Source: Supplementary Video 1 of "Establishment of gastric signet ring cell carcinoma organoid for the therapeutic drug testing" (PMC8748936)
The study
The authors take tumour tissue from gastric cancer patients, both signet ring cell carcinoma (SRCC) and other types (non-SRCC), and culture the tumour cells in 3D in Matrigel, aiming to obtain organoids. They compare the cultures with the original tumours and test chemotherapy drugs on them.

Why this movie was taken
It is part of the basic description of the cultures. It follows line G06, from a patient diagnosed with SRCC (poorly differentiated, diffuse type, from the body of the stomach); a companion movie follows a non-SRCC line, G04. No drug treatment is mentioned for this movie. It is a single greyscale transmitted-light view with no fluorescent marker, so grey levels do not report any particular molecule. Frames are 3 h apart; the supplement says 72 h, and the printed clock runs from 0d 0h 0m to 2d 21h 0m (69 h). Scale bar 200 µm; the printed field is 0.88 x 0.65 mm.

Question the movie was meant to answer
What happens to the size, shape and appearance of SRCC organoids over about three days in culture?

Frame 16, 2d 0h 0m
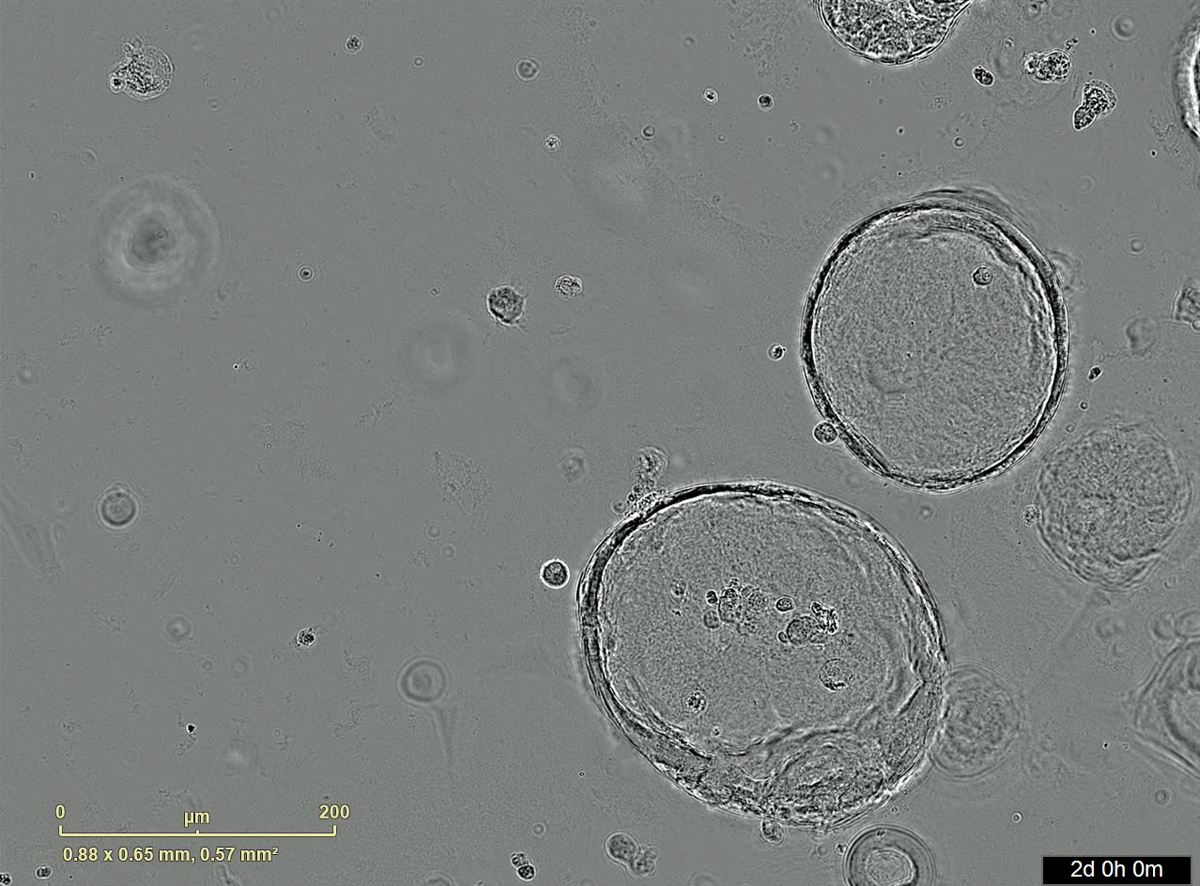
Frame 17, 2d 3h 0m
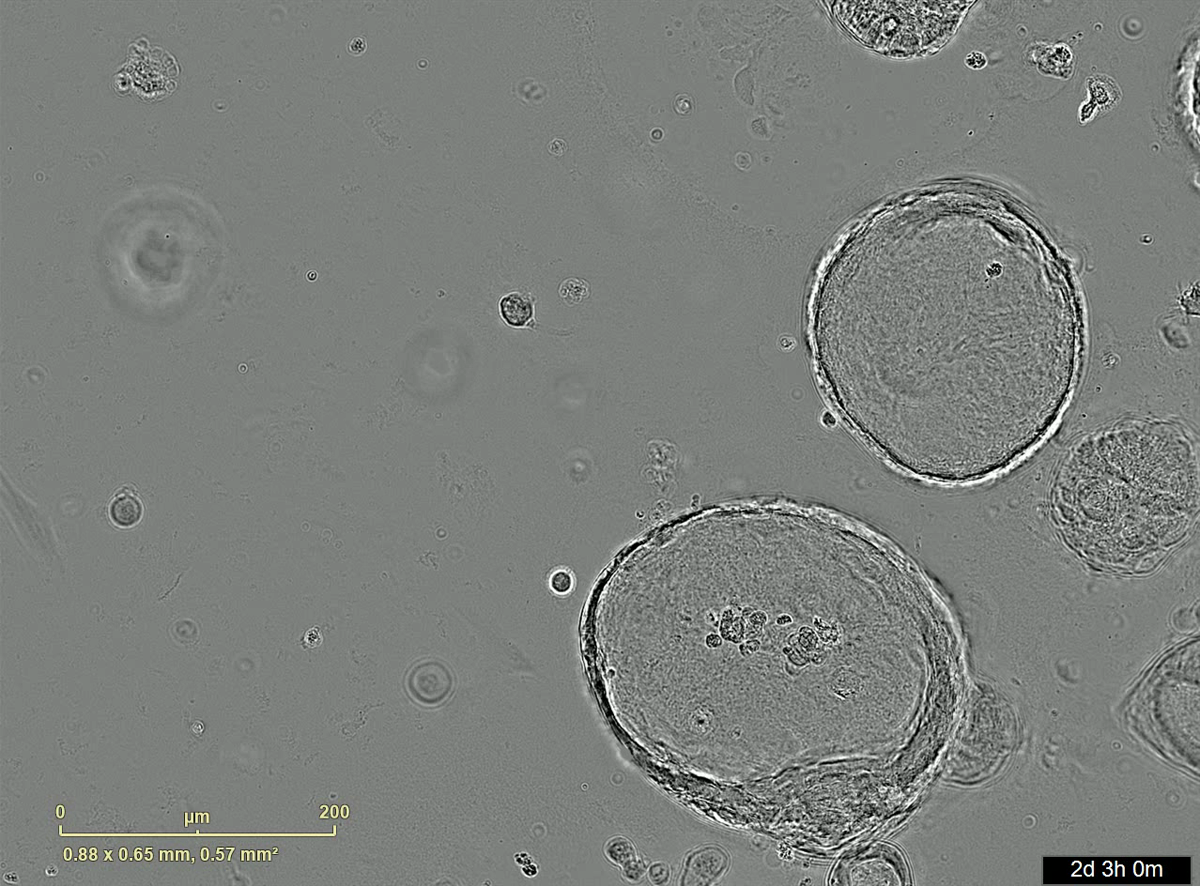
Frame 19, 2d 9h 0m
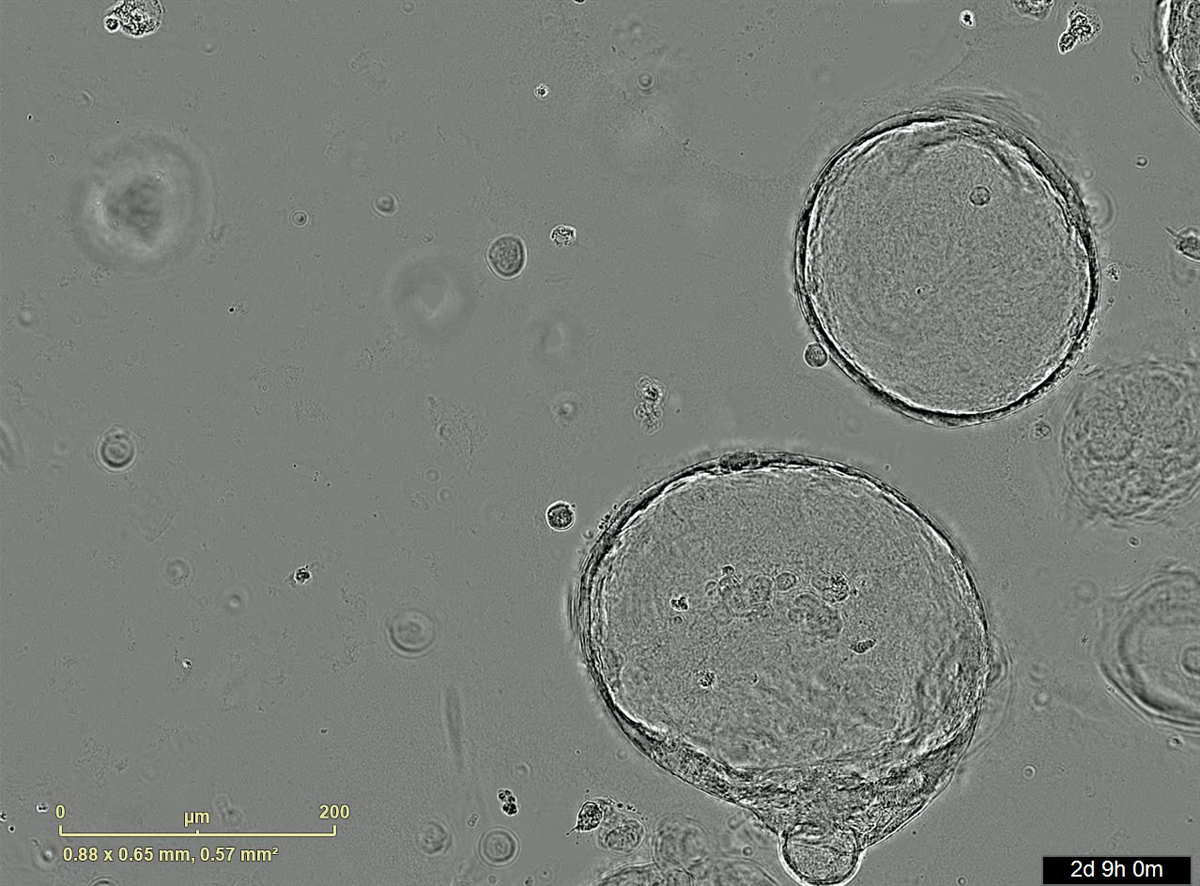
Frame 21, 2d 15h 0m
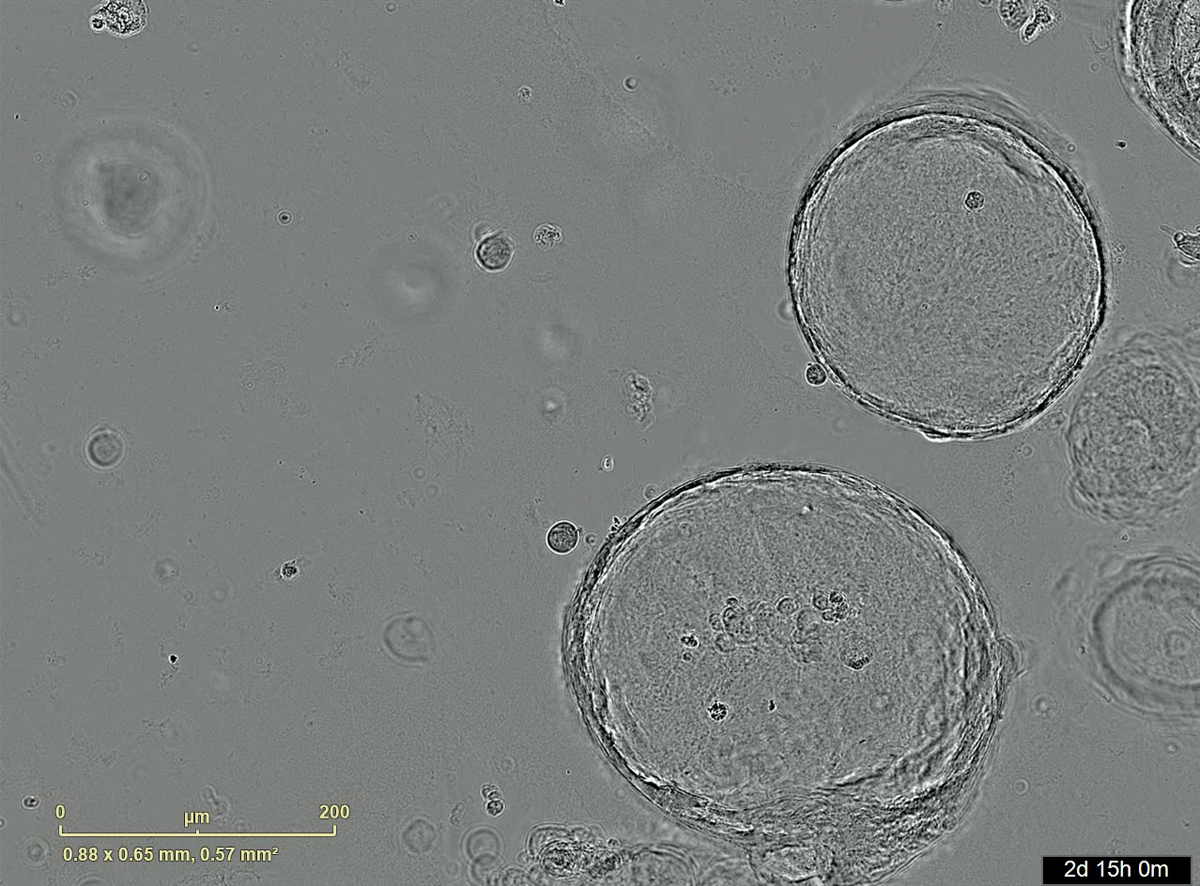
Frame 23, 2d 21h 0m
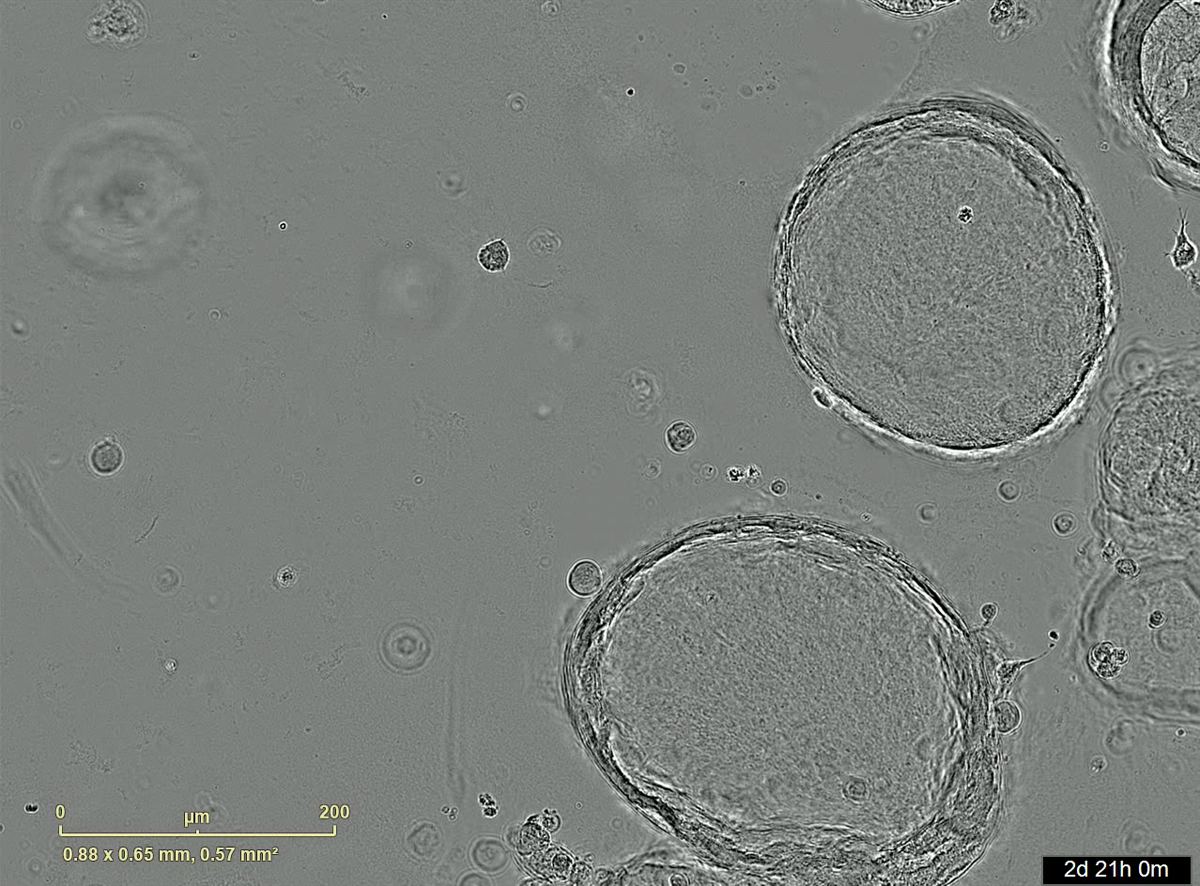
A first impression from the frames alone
Partial deflation expels nearly the whole lumen load while the lumen stays large. Seen: up to 2d18h the lumen holds the same group of round and granular bodies. At 2d21h nearly all are gone, the upper wall has moved inward, the rim looks thicker and layered, and new granular clumps lie in the gel. The earlier right-edge organoid instead lost its whole lumen and became compact. Inference: a breach that vents part of the contents and perhaps reseals, closer to a relief valve than a terminal burst. If so, size curves would be sawtooth, and organoid diameter in a drug test would confuse venting with drug response. There is only one post-event frame, and the breach is not visible.

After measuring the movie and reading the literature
Tumour cyst loses debris, stays mostly inflated
In one cyst, within one three-hour gap, a hollow stomach-cancer organoid that had been growing lost nearly all the loose bodies visible inside it and became somewhat smaller, while new loose bodies appeared in the gel beside it; it probably leaked, but the leak itself and any resealing were not seen.

The breach, and whether it closed, cannot be tested here: one plane, no dye, and one image after the event (frame 24 repeats 23). What follows concerns one cyst and one event.

The largest hollow organoid of signet-ring line G06 grows for two days carrying round cells and dark granular bodies in its lumen. Between 2d18h and 2d21h they disappear from view. Bodies covered 3,416-7,184 px of the central lumen in all 11 measured frames from 8 to 22, and 198 px in frame 23. Focus wandered in earlier frames without hiding them, but it also changed in this interval.

The cyst became smaller. Its fitted outline dropped about 10% while the neighbouring cyst grew 3%. The lumen dropped 19-28% by fit, about 13% by hand, and stayed about 245 x 190 µm. These are approximate: the lower wall leaves the frame, and the lower lumen edge moved down too, so part is displacement.

New bodies appear in the gel above and to the right: single cells, paired clumps, a 4-5 cell cluster, and a stretched cell with thread and bead. Texture in the right-hand gel box roughly doubled and far gel did not change; the box above showed no clear rise. The movie has its own positive case: at frame 7 to 8 the right-edge organoid lost its lumen, leaving an arc of specks, and stayed compact. In G04, the one cyst measured lost about half its load gradually but never emptied; others, by eye, did not collapse.

Seen: loss of visible load, smaller size, new bodies nearby. Inferred: that the wall opened and the load left through it (about 75%). The main rival, a depth change, leaves the new gel bodies unexplained. A collapse caught halfway fits as well as a reseal. The first reader's observation holds; 'relief valve' and 'sawtooth' go beyond one frame.

The source paper cites the movie only as growth. Its drug tests used metabolic viability and annexin staining, not diameter, so the warning about drug curves does not apply to it. Rupture, deflation and re-expansion are established in pancreas and cholangiocarcinoma organoids (PMC7903752). What remains new is one gastric case with near-complete loss of visible solid contents at a modest loss of size. A dye-filled lumen, a z-stack and a few more hours would decide.

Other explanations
1. Bodies still inside at another depth (focus change, settling or rolling of the cyst), about 15%. For: one plane, focus changed between 22 and 23, the cyst was displaced, a few faint rings remain. Against: earlier focus changes left detectable bodies (11 of 11 measured frames); the upper cyst's body remains visible; it does not explain new bodies in the gel or, easily, the smaller outline.
2. New gel bodies unrelated (moving single cells, debris from lower or right-hand organoids), about 10%. For: single cells move here, two bodies already sat on the right wall in frame 22. Against: many appear at once beside the cyst that lost its load.
3. Terminal collapse caught in progress: a version of the wall opening, about 35-40%. For: the right-edge organoid collapsed fully and did not visibly regain a large lumen in the next 45 h, though out of focus for the later part. Against: most of the lumen was still there. No later frame can decide.
4. Splice or duplicate between 22 and 23: excluded; gel objects continue with one small drift and only 24 is a repeat.

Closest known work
PMC7903752 (Hof et al. 2021; opened at relevant passages): the nearest paper. Pancreas and cholangiocarcinoma organoids inflate, suddenly shrink and expand again ('size oscillation'); its model has the shell rupture beyond a stretch limit, release liquid and deflate; frequent below 400 µm diameter. Same: expansion, then sudden loss of size in a hollow organoid of about 300 µm. Different: gastric signet-ring cancer line; the passages read concern fluid and size, not expulsion of solid bodies; re-expansion was seen there, not here. What is left as new: one gastric case with loss of nearly all visible solid contents at a modest loss of size.
PMC10937908 (opened by keyword): organoid size as a fluid-secretion readout; no passage on burst or collapse.
PMC12807866, PMC12238380 and PMC8664257 (openings only, not opened): lumen pressure and permeability, lumen fusion, Hydra inflation-deflation cycles.

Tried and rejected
Round cell at the upper-left wall as a marker of inward gel recoil: it moves about 22 µm inward from 22 to 23, but by a similar amount from 20 to 21 when the cyst was not shrinking, so it is not evidence. First lumen-load boxes included wall and showed no drop (fraction above 3x median 0.038 to 0.037); replaced by a central ellipse. Gel box above the cyst: no clear rise. Whole-object segmentation merged the cyst with lower organoids; replaced by ellipse fits. Early outer fits (frames 8-12) took in the lower organoid and are not used. A check printed nothing; rerun as a check. One patch (cell497, 22 to 23) mis-matched; drift is taken from the agreeing patches.

